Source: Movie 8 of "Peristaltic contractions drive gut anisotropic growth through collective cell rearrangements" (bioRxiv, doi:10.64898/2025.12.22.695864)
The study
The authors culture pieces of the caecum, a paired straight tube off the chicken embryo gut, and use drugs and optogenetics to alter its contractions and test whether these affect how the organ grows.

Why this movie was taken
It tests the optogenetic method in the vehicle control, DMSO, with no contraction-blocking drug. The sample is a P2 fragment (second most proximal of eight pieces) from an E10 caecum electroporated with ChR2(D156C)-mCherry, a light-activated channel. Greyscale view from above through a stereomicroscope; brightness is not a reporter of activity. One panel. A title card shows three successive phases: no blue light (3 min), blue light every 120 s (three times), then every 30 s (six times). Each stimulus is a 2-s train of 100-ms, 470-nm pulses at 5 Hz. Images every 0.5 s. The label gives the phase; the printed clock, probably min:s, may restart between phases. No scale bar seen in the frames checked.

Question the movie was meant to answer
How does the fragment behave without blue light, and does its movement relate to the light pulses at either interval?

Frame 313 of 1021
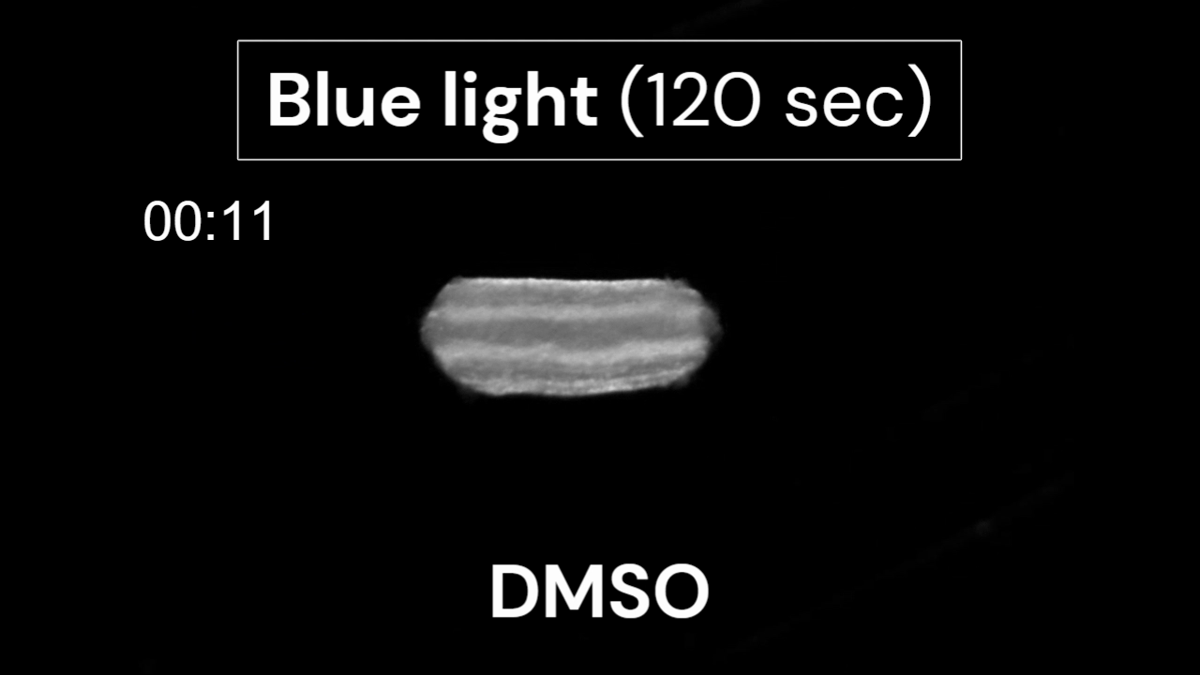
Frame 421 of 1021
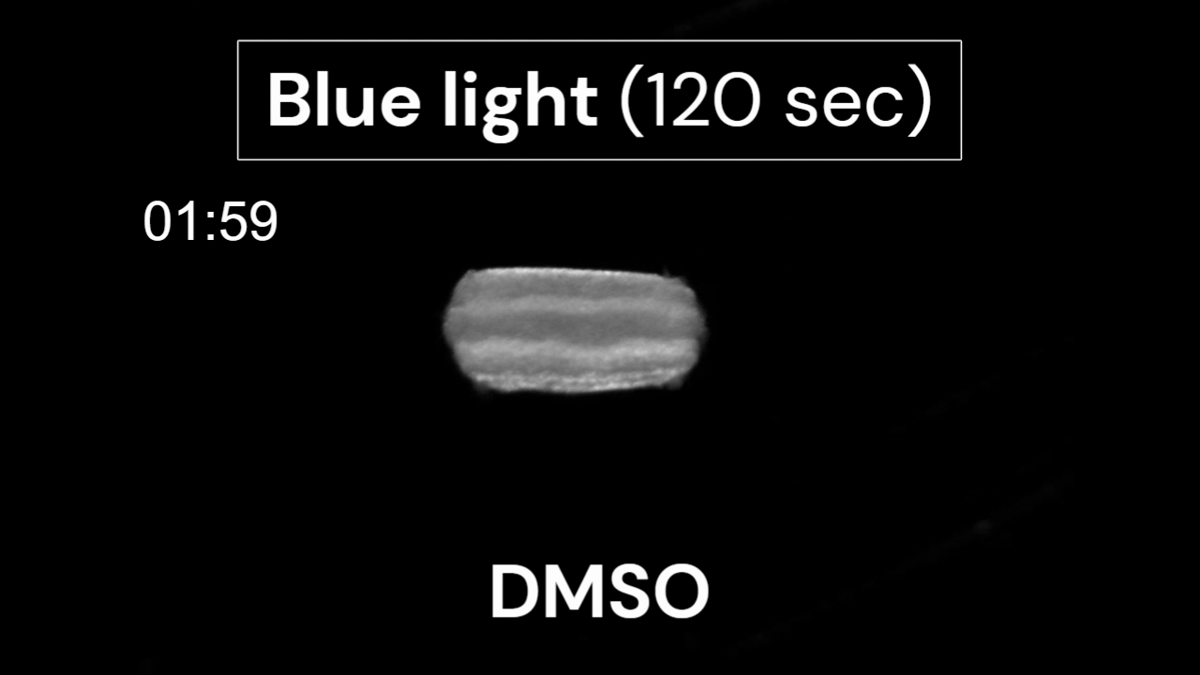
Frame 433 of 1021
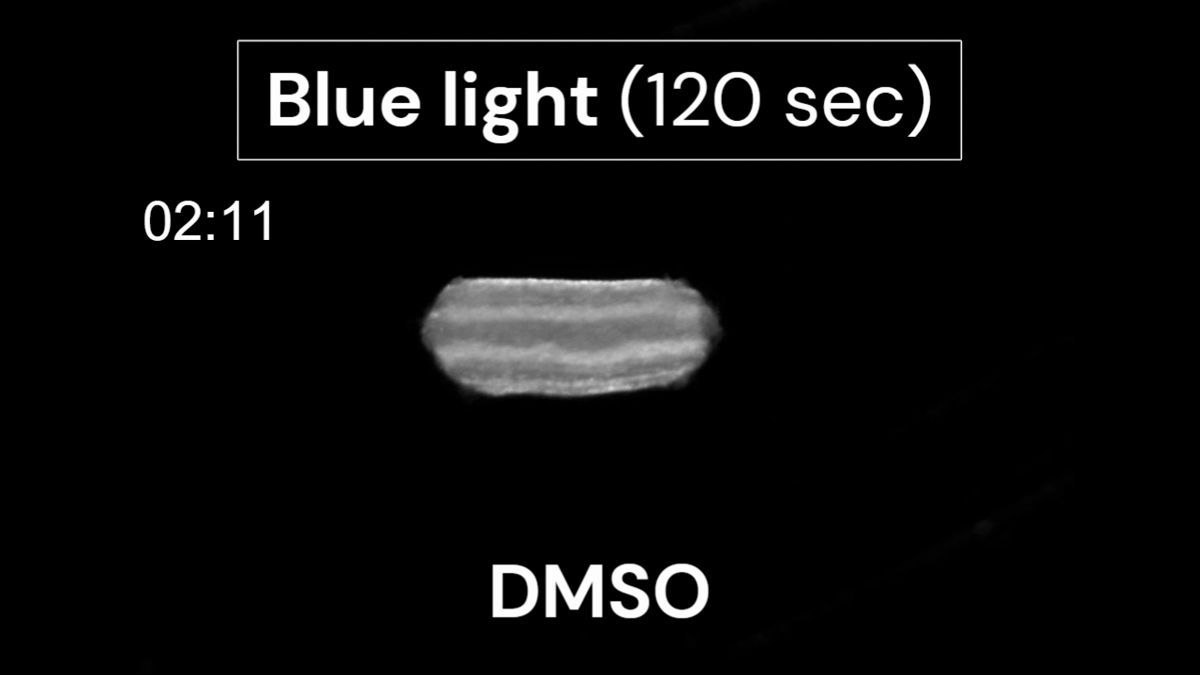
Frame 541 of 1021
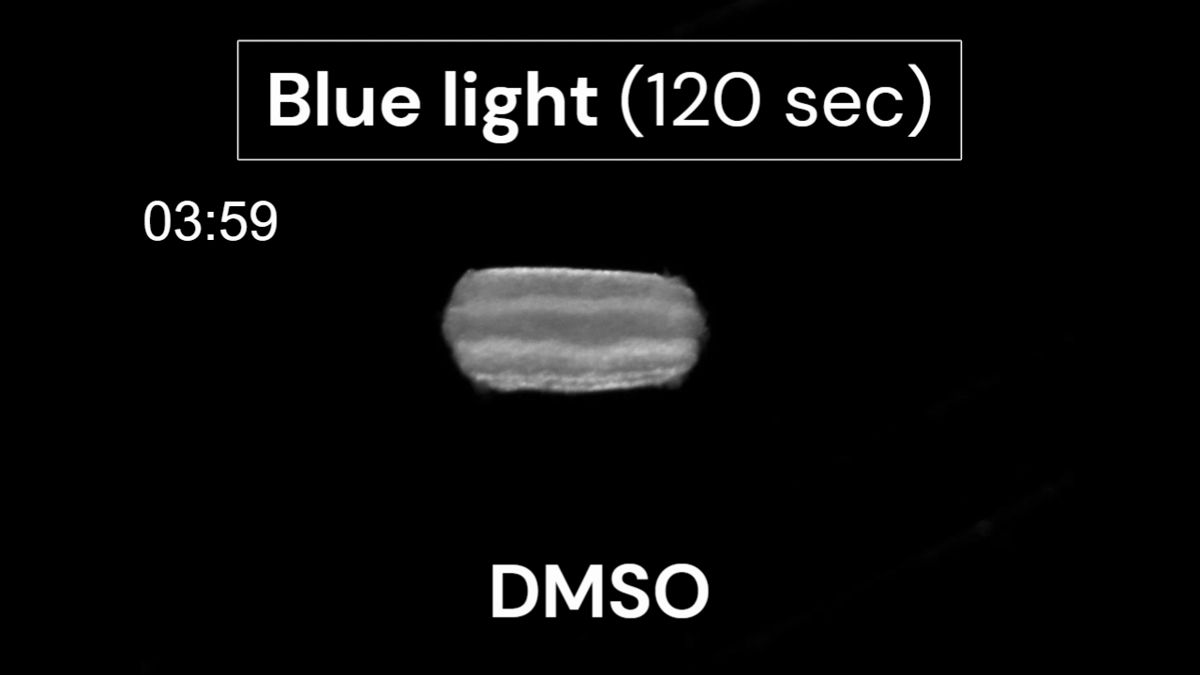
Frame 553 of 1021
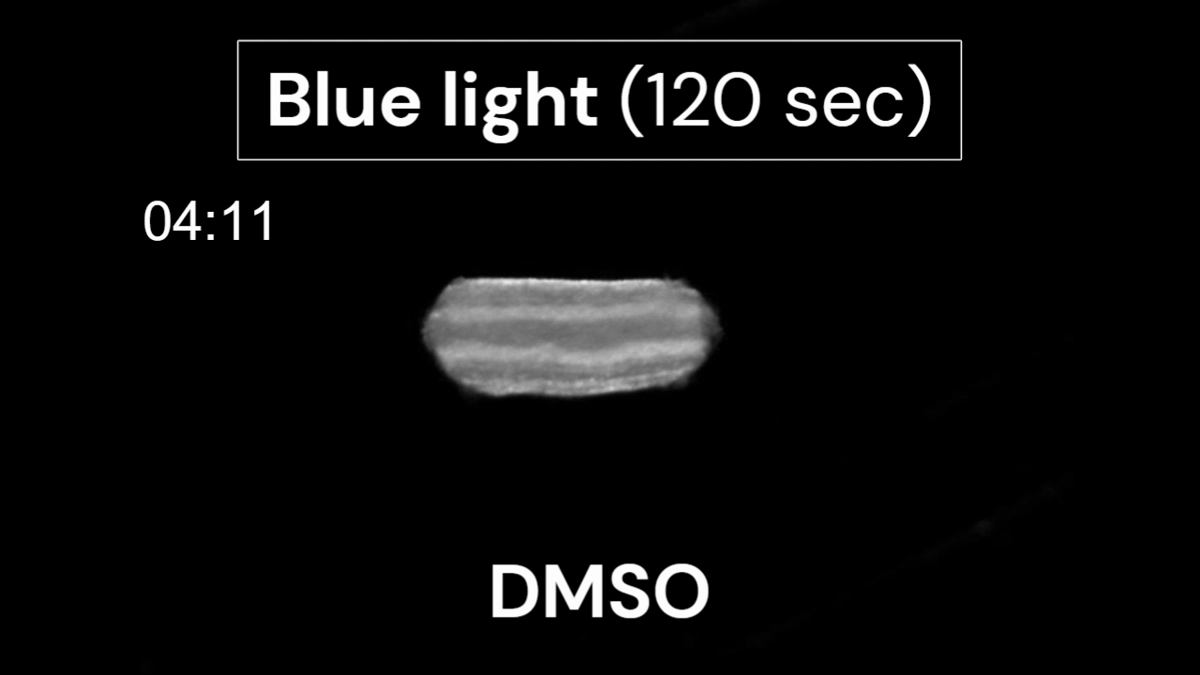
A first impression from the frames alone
One light train ends spontaneous peristalsis, and it never returns in the movie. Seen: five travelling rings cross or start in the 3 min before light. None is found after the first train, including about 4 min without light between the third train and the 30-s phase. The muscle stays excitable, because every later train evokes a full contraction, so pacemaking is silent while contractility is intact. Known: ChR2(D156C) closes slowly (reported time constant near 76 s), so residual current should be small by the end of the long wait. Inference: the pacemaker may be held in a depolarisation block, reset into a lasting quiet state (for example by calcium-store or chloride-channel changes), or inhibited by the stretch. A chance pause remains possible, because other untreated fragments can rest for over 2 min.

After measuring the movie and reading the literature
After light, gut squeezes no longer travel
In one piece of embryonic chick gut, five squeezes travelled along the tissue in the three minutes before blue light and none in the long gaps after it, but at least one weak squeeze still began at the usual starting end and died out, so the rhythm was not fully silent, and the cause is untested.

The observation holds for travelling waves and fails for silence. In the three minutes before light, this fragment made five contraction rings, all starting near its right end and running left. After the first train there were none in about 450 s of testable time, including the 240 s between trains 3 and 4. A pasted ring of one tenth normal size would have been seen in the middle of the tissue. Meanwhile nine of nine trains made the whole piece contract, though the responses shrank at 30-s spacing, from 51 to 23 px of lengthening, so 'full' is wrong.

A check of the ends came out against the claim. About 112 s after train 3, the right end, where rings used to begin, made a small local movement, 1.5 px against about 3.3 px for earlier starts, and relaxed without spreading. It is confined to that zone, unlike the whole-field flickers in this movie and in Movie 9. End-zone brightness did not confirm it, and a second, opposite movement at frame 535 is unclear. One weak start is enough to say that pacemaking was not shown to be silent. What disappeared is the travelling wave, with starts becoming rarer and weaker.

Whether light caused this is untested. There is one specimen and no unlit ChR2(+) partner. Light alone is not responsible, since four of four ChR2-negative fragments keep beating under it. But an unlit aphidicolin fragment rests 240 s, and a ChR2-negative fragment in Fig. 2f about 435 s. Rough Poisson probabilities for the record range from 0.07 to 0.004 at usual rates. Nor can 'one train' be blamed: the wait after the first is only 120 s.

Earlier work by the group makes some effect likely. A tapped fragment restarts its rhythm, and lit hindguts lose most intrinsic waves, ascribed to collision. Neither fully fits minutes of loss in an isolated fragment. Relaxation after light is slower than after spontaneous waves in Movie 5, which would suit a slowly closing channel, but the contraction is also larger and shape returns to baseline with no wave following. No electrical or calcium signal exists, so depolarisation block, calcium stores and stretch are all untested.

Fig. 2d plots this recording, with arrowheads before light and none after; the text, as searched, is silent on it. The result is a single, already plotted case of a known kind. The useful follow-up is to film ChR2(+) DMSO fragments for longer, with and without light, and to score starts at the ends as well as waves.

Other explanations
(1) Chance pause or change of rate, about 0.35. For: 240-s gap in unlit Movie 7; about 435 s, by my reading of the axis, in a ChR2(-) DMSO fragment at 12 h in Fig. 2f; in 41 pooled intervals, 3 are 120 s or more and 1 is 240 s. Against: rough Poisson P for 0 waves in 450 s = 0.07 at 21/h, 0.024 at 30/h, 0.004 at 45/h, about 0 at the pre-light rate. These P values assume independence, choose the 30-s exclusion by hand, and would rise if the end event were counted. (2) Failure to spread with starts preserved, about 0.25 (overlaps with the best explanation). For: one weak start that stays local. Against: only one clear event, so rate of starts has also fallen greatly. (3) Residual D156C current or depolarisation block, about 0.15. For: long open state (PMC8909857); half-relaxation 16-20 s against 6-9 s in Movie 5. Against: larger contraction in another specimen; fitted slow constant varies 37-68 s with window, and Movie 5 itself has about 40 s; length back to baseline by 700-778 without a wave; a local start did occur. The 76-s figure was not verified. (4) Light or heat alone, below 0.05. (5) Travelling waves missed: below 0.05 in tested windows above 10% size. (6) Frame splice or compression: the pre-light ring continues across frames 301-303; isolated whole-field flickers at 617, 737, 741 occur in all or most blocks and resemble those in Movie 9, so were not counted, unlike the end event at 655. (7) Stretch inhibition: no test.

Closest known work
Nearest: PMC10245550 (opened), same group, E12 hindgut with ChR2(D156C): 4.0 to 0.8 intrinsic waves per 10 min during light at 1-min intervals (n=5). Same: light-driven contraction with fewer intrinsic waves. Differs: focal light, waves arriving from the ileum, and loss explained by collision, which cannot apply to an isolated fragment. PMC11903454 (opened): P2 rhythm reset by a tapped contraction (delay 30.75 s, n=6) and lower later rhythm after 3 days of 30-s light-driven waves (n=4). Same: forced contractions delay or slow spontaneous ones. Differs: one interval or days. PMC8039938 (opened): ChR2 mouse stomach; nothing on post-light arrest in the passages read. PMC8909857 (opened): long open state only. No match in searches 17, 23, 29, 38. Left as new: in one isolated fragment, minutes without a travelling wave after trains, with one weak local start that failed to spread.

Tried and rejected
Optical flow failed for lack of memory. The narrowing map in a check failed (upper stripe at the image border). The filter of a check leaked from neighbouring light contractions. A check looked only at the centre (columns 8-25 of 29) and so missed the end event; the end search in a check also missed it because it scored positive shifts only, while its picture (column 0 at the top) showed it. The block-wise and signed tests of checks then resolved it. End-zone brightness gave no peaks, so it does not independently confirm the event. Movie 7 small peaks at 161 and 301 were left out of the interval pool.

